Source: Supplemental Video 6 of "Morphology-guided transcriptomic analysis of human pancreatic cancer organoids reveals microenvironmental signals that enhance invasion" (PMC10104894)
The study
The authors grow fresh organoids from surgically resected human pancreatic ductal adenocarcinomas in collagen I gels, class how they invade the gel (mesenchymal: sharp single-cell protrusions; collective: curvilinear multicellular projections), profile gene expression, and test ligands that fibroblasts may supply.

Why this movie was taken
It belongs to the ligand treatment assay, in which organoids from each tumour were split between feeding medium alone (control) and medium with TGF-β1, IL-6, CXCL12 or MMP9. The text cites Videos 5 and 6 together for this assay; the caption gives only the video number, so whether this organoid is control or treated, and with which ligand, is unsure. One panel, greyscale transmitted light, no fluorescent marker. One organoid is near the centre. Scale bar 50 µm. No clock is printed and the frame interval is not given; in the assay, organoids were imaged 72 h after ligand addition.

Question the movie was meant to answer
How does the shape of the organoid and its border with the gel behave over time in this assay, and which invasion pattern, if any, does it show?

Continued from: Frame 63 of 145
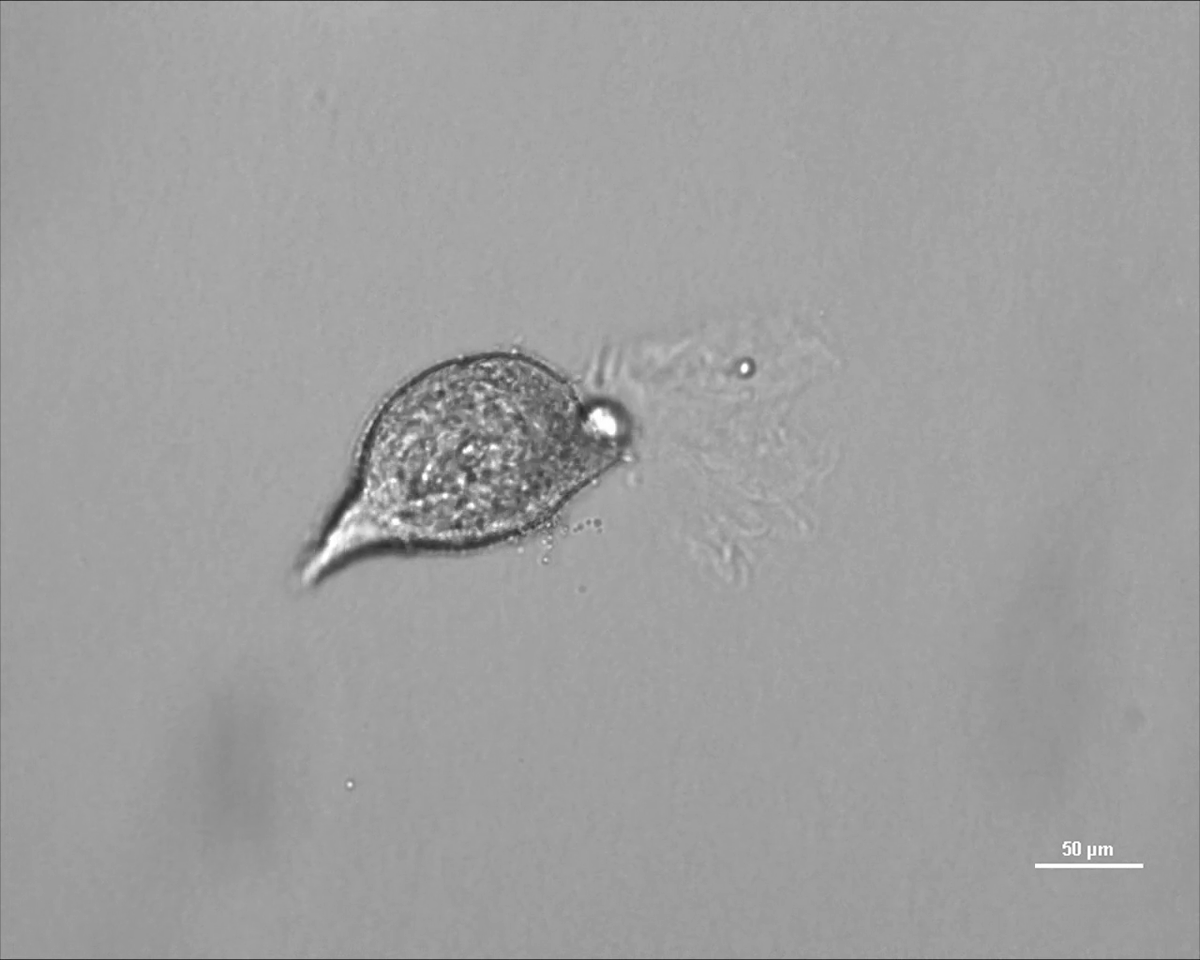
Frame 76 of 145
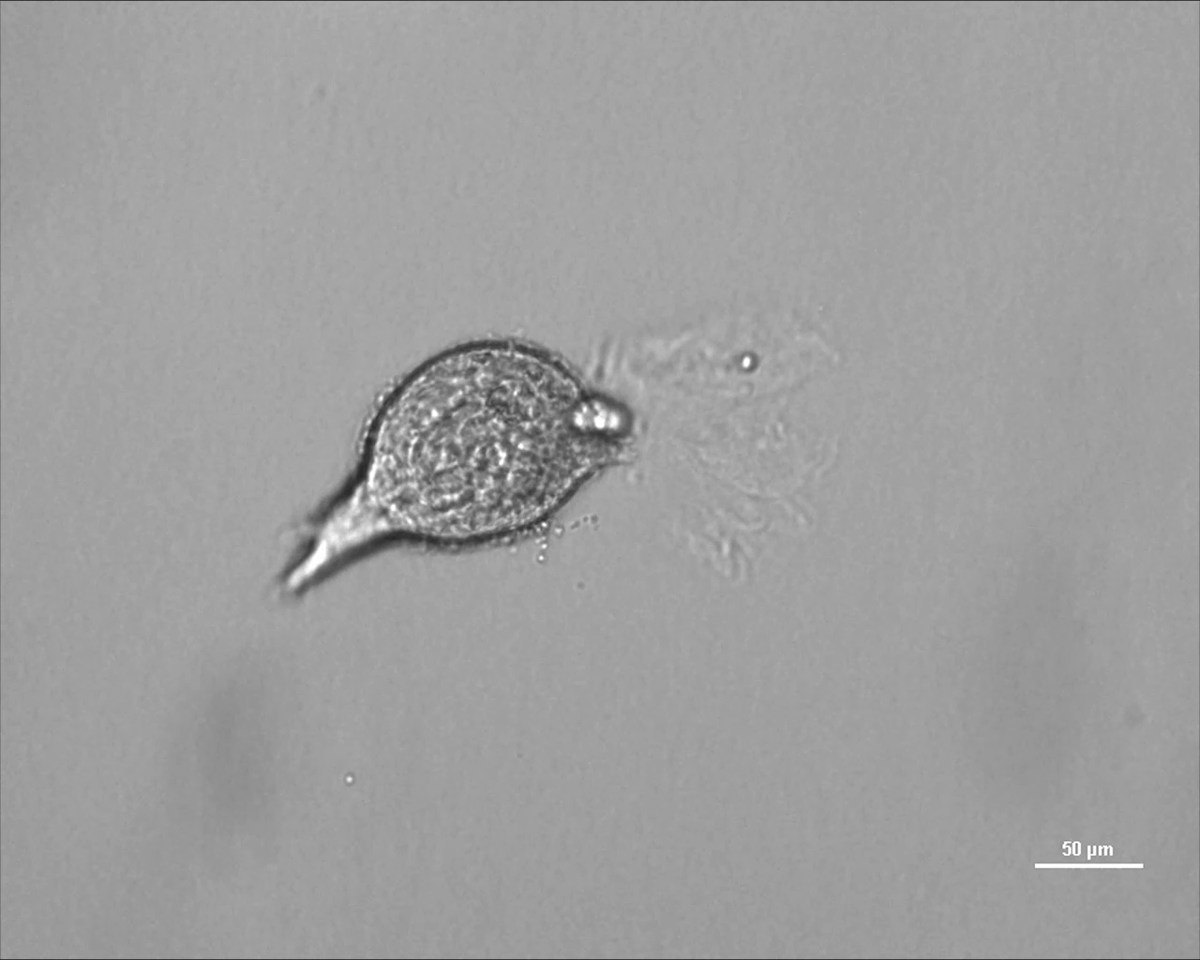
The organoid is pushing its first front further into the collagen while its second front stalls, so invasion is again lopsided. Relative to a speck in the gel, the first tip held nearly still for about half the interval, then advanced steadily by roughly 10 µm without the recoil seen earlier. The neck lengthened with it, and the core behind remains rounded and cohesive. Probably the tip found firmer integrin grips, so actin-driven extension was kept rather than lost. The neck now carries a faint side spike, perhaps a new probe of the gel. Continuous attachment to a broad base favours a cohesive strand, but one elongated leading cell is still possible.

The second pole briefly sharpened, then became blunt and ragged with no net gain, suggesting that its grips still turn over.

The neighbouring cell became angular, rounded again, then settled into a lobed oval partly overlapping the organoid. Blebbing or failed respreading fits; division is possible, but no clear cleft separates two daughters.

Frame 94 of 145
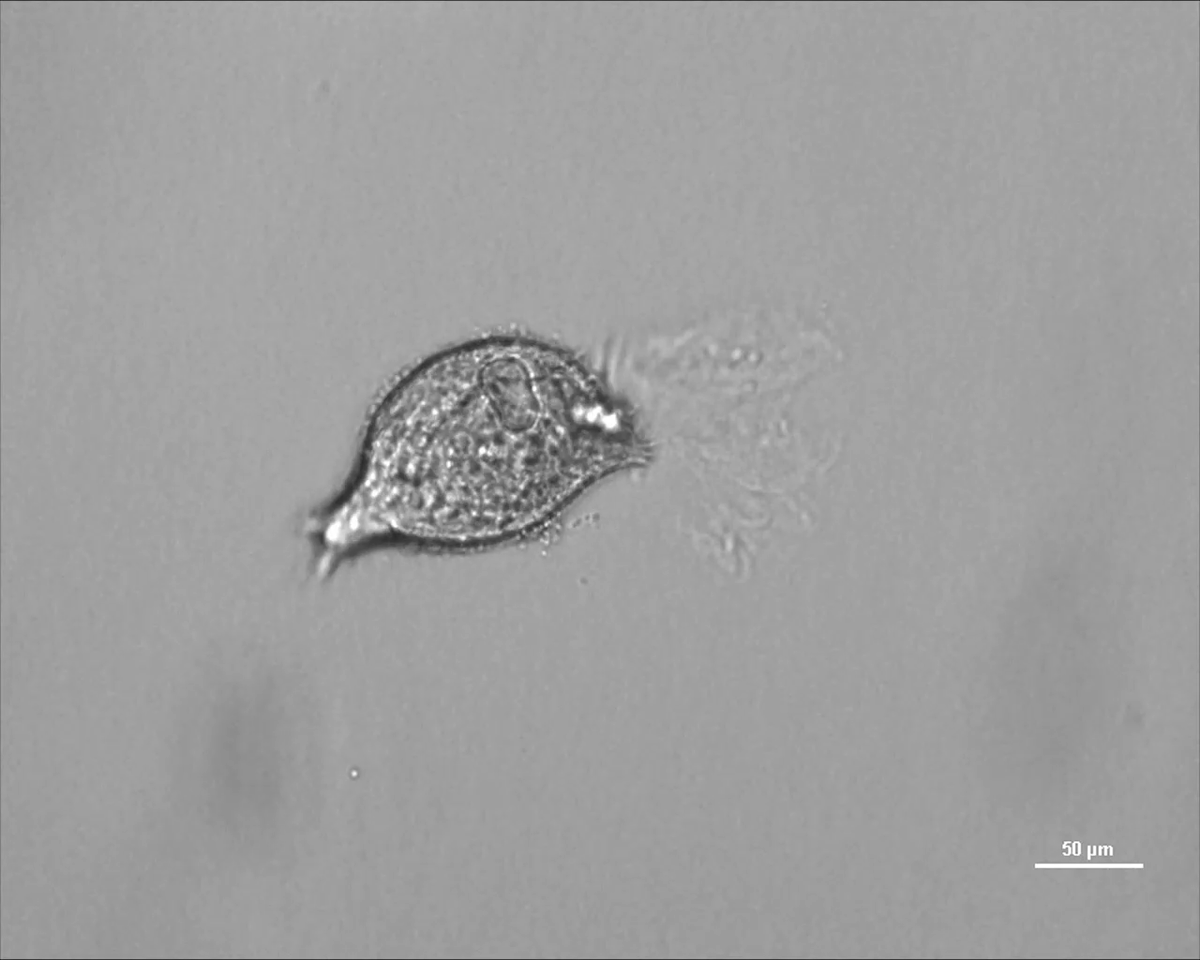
The organoid has lost most of its longest invasive front, showing that this extension into the collagen was still reversible. Relative to a speck in the gel, the first tip eased back by roughly 10 µm early on, recovered, and probed about 5 µm beyond its starting reach through fine end spikes. Near the end the thick neck collapsed toward the body by roughly 25 µm, leaving a blunt, branched stump with thin spikes. Probably the grips gave way under actomyosin tension, so the firmer anchorage I suggested earlier did not last. The spikes may be trailing fibres or new probes.

Before that collapse, the second pole had already rebuilt from a blunt snout into a beak with fine tip spikes, more than 10 µm further out, so its advance was not a consequence of the first front's recoil. As the first front collapsed, this beak gave back about 5 µm, so both ends lost some grip at about the same time, perhaps by chance or through a shared contraction.

Inside the core, a closed oval outline has become clearer and larger, now about 30 µm across. A lumen, large vacuole or engulfed cell would fit; focus also shifted.

The neighbouring cell keeps changing its lobes, with no clear division. No cell has left the organoid, so cohesion persists without settling the invasion class.

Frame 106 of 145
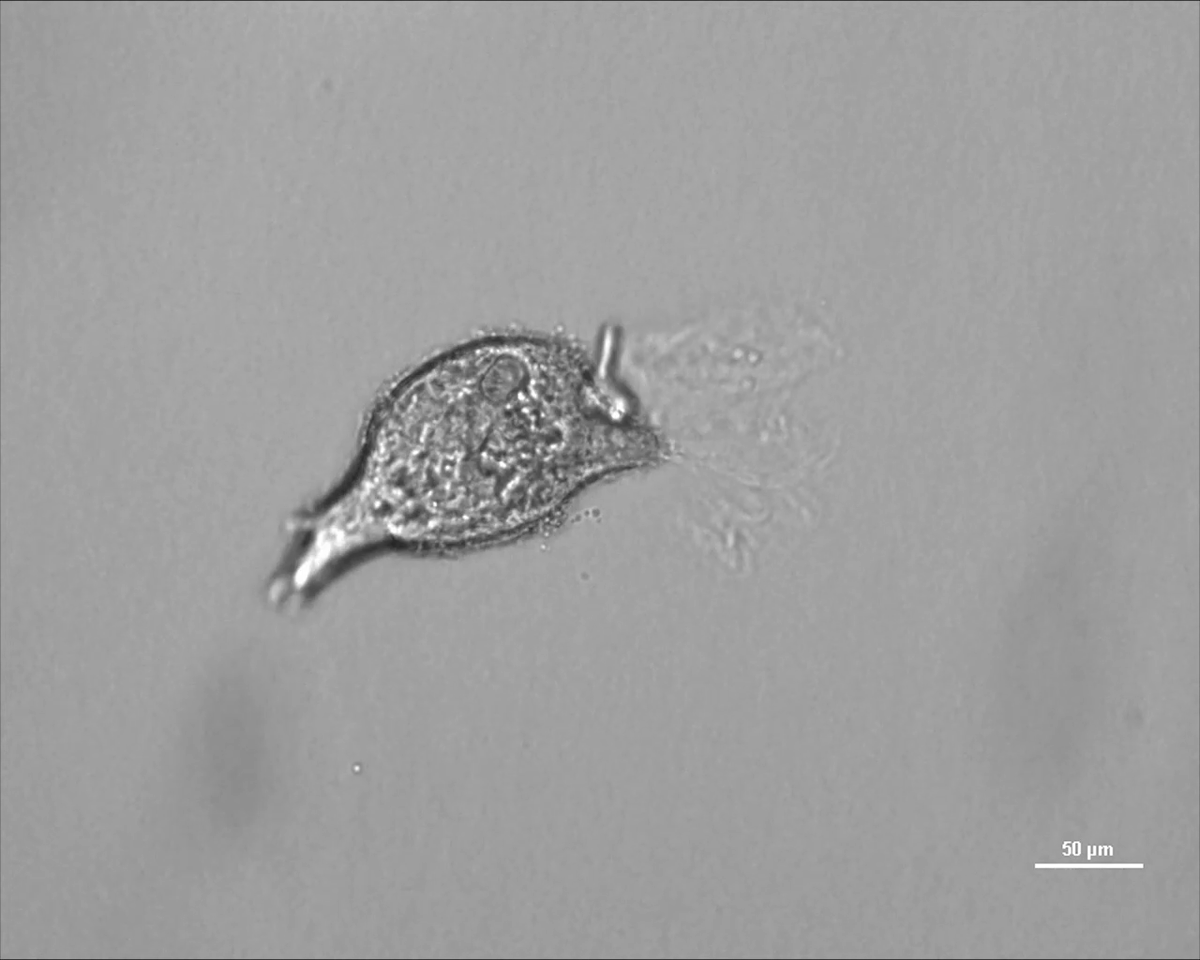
The organoid has rebuilt the front it just lost, so the collapse released its grip on the collagen without ending invasion there. The stump first sent out two long, thin, splayed prongs over roughly the old path, and the space between them then filled abruptly to make a thick neck that kept extending. Relative to a gel speck, the furthest tip regained about 25 µm, roughly what the collapse had cost. Probably actin-driven probes regripped first and cell bodies or cytoplasm then filled in behind, helped perhaps by collagen already loosened. In other pancreatic cancer organoids in collagen, spiky tip cells lead multicellular branches and the matrix is permanently remodelled [PMC9445099]. The neck is again broad-based and attached, still favouring cohesive outgrowth without settling the class. The body's outline also enlarged, by over a tenth, so the new reach does not come only from stretching a fixed shape.

The second pole stretched into a fine point nearly 20 µm further out, then recoiled more than halfway, leaving a faint thread beyond its tip that could be a retraction fibre or strained matrix. During that recoil the neighbouring cell shot out a straight process about 25 µm long. It previously contracted as this beak collapsed, so simple coupling now looks weaker.

The core's 30 µm oval resolved into two adjoining rounded outlines, so my reading of one enlarging structure was probably wrong; vacuoles, small lumens or engulfed cells remain possible.

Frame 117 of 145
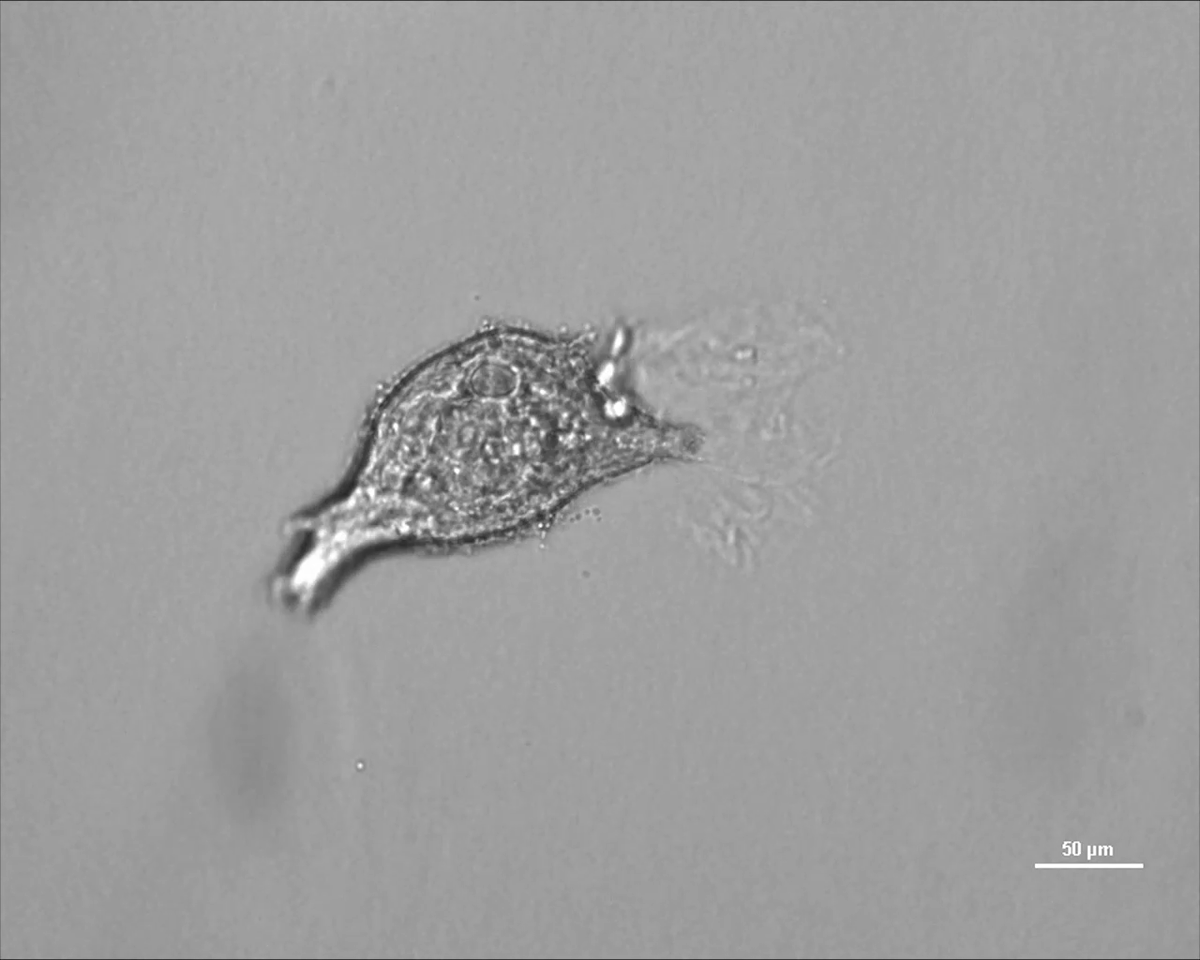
The organoid is now holding both fronts extended at once. Relative to gel specks, the second pole regained about 15 µm, nearly all in a rapid early extension, then held its reach. It regrew toward where the faint thread had been left, so the earlier recoil probably left residual anchorage or a track that guided new protrusion. Its fine point has since become a blunter, granular tip on a slender neck, perhaps as cell content filled in behind the leading edge.

The first front made no net gain. Its neck slimmed, lost its side spike, then broadened as a spike reappeared near the same place, which fits regripping at a favoured collagen site, though focus may contribute. Both fronts stay continuous with the core, so cohesive outgrowth remains favoured but unproven.

The neighbouring cell's straight process has become beaded, probably through blebbing or partial retraction. One inner oval of roughly 20 µm dimmed and returned at similar size, so it is not clearly enlarging.

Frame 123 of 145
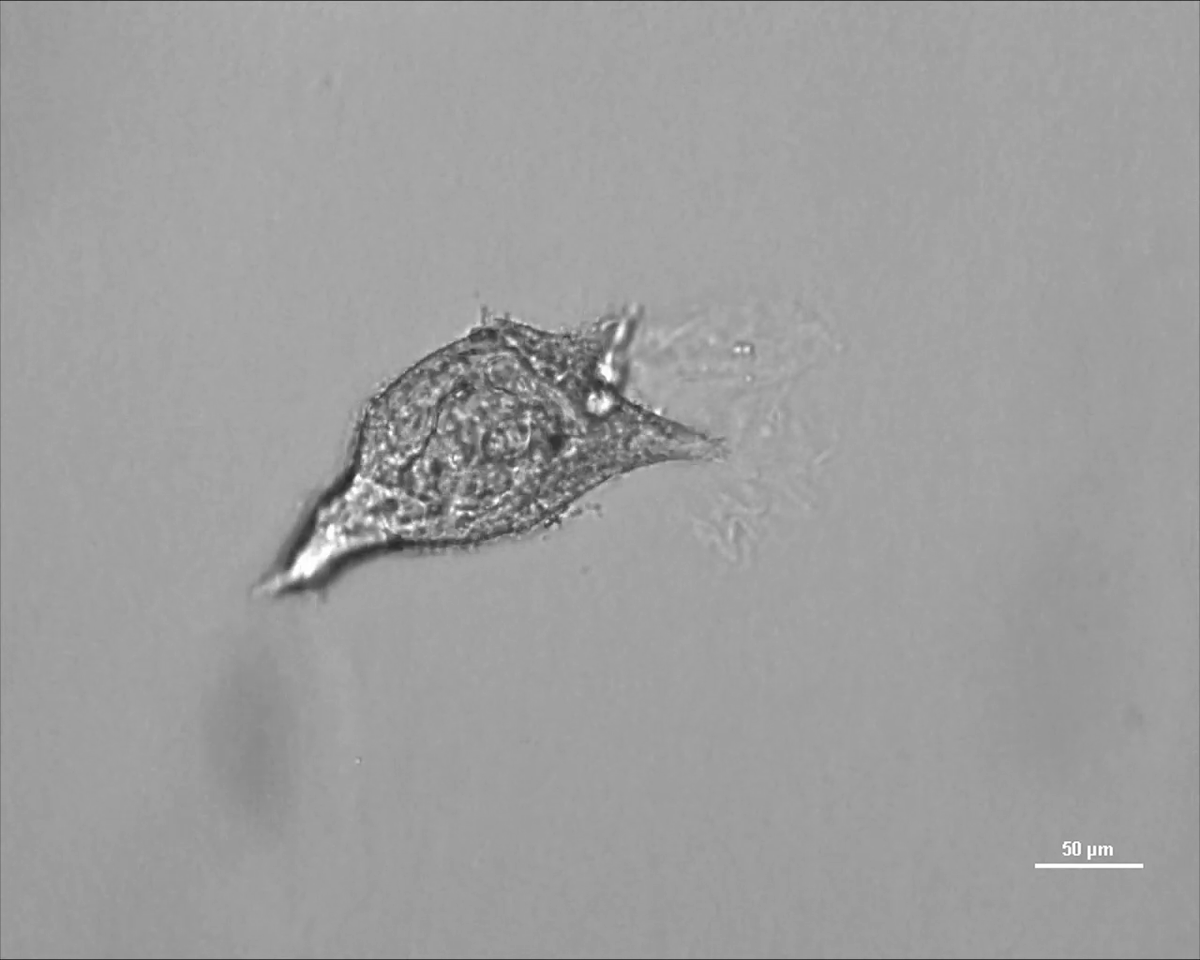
The organoid is sharpening both invasive fronts, probably as cells drop weaker collagen grips and focus tension on fewer anchors. At the second pole, the blunt tip abruptly narrowed and extended about 12 µm, then held, consistent with renewed protrusion along its established path. At the first pole, the side spike and forked end merged into one point that gained roughly 10 µm on one side while the other side withdrew, so much of this is redirection. Both tips still taper from broad, attached bases.

Beside the neighbouring cell, whose process lost its beading, the organoid's border has drawn out into a third corner along that process, perhaps through adhesion or shared anchorage.

Within the body, curved seams now separate the rounded core from flanking tissue, probably cell boundaries or folds; this makes a layered, multicellular outgrowth more plausible. The inner oval shrank slightly, then disappeared as focus shifted, so its collapse is not established.

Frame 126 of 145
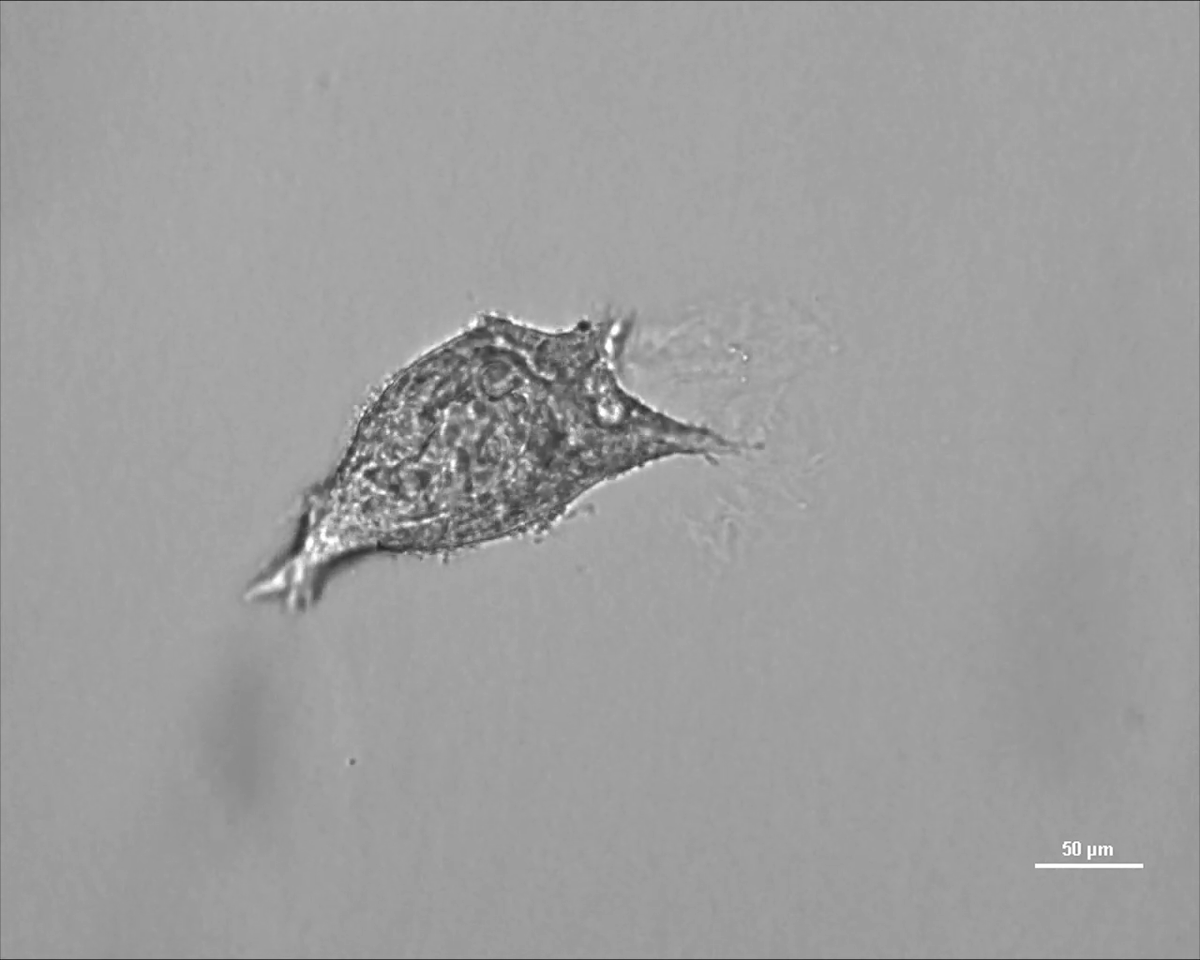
The organoid is probing the collagen again at both fronts, gaining reach mainly through fine processes rather than by moving its body forward. At the first pole, the single point quickly split into two prongs, and both persisted. Relative to a gel speck, the outer prong barely advanced, so the focusing of tension on one anchor that I proposed last time was short-lived. Probably actin-driven protrusion resumed beside the existing grip, testing a second site.

At the second pole, the beak slimmed and a thread-like tip reached roughly 18 µm further. Most of that gain appeared in one step together with a focus change, so part of the thread may have been present earlier but out of focus; the later, smaller gain is more secure. Its base remains broad and attached, so cohesion still holds.

The third corner persists, and a smooth, inward-curving border now links it to the second beak past the neighbouring cell's rounded body, as if tissue is stretched between anchors; overlap in depth could look similar. A sharp round outline of nearly 20 µm is visible inside the body again, which argues against collapse if it is the earlier oval.

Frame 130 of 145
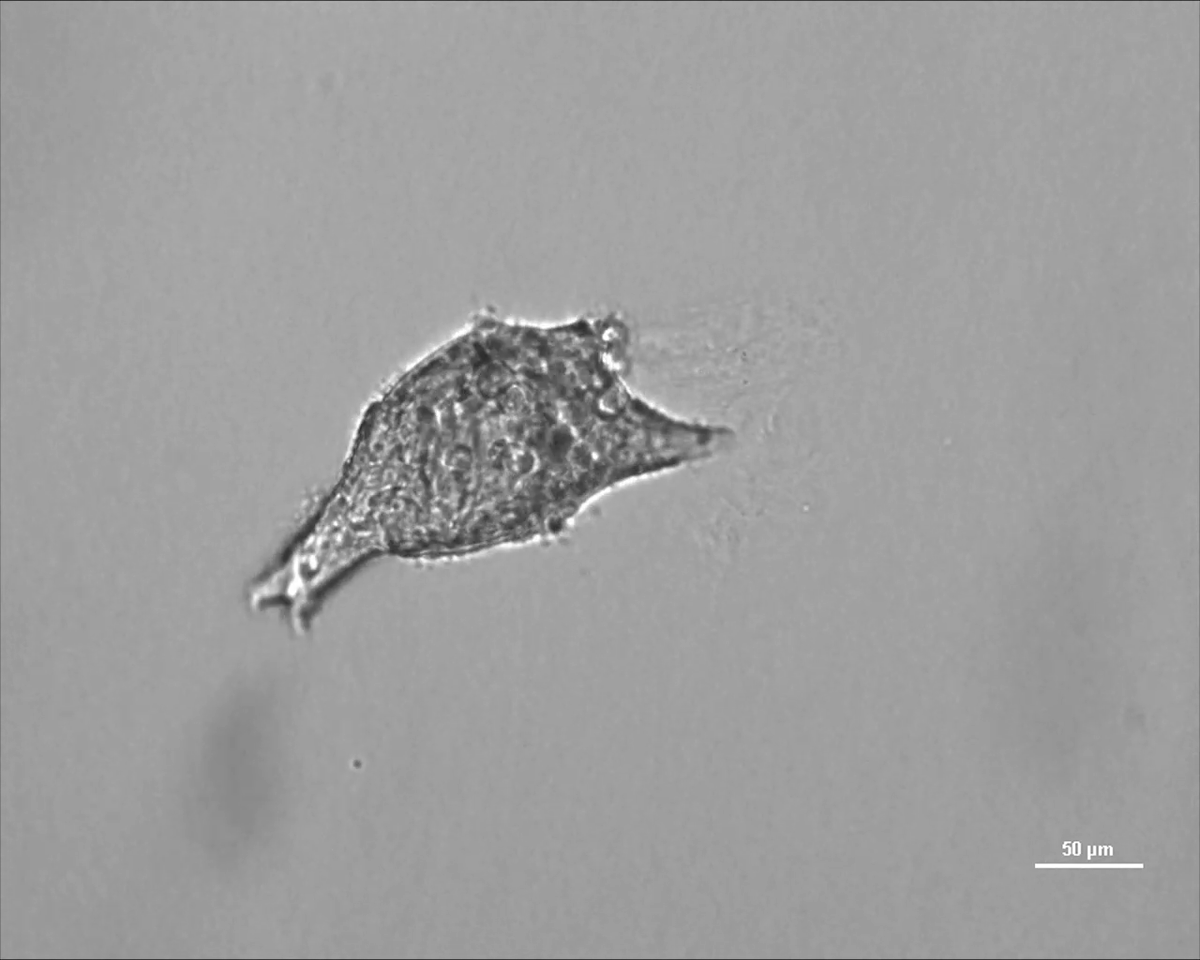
The organoid is lengthening and broadening its fronts while the finest probe at the second pole is lost. There, the thread-like tip grew slightly, then vanished quickly, cutting the reach by about 15–20 µm. The beak behind it became broader and blunter. Probably the thread lost its grip and was withdrawn while the wider front stayed anchored, though a simultaneous focus shift may have hidden part of it.

At the first pole, the inner prong grew roughly 8 µm relative to the gel speck while the outer one barely gained reach, so the second probe is taking hold. The adjoining flank has also curved inward, making the granular neck longer. Tissue is probably being stretched or drawn from the body into the front, which strengthens the case for a cohesive strand.

The neighbouring cell's process has broken up into rounded lobes again, probably by blebbing. Several rounded outlines of 10–15 µm now show inside the core; nuclei or vacuoles would fit, so the single earlier outline need not be a lumen.

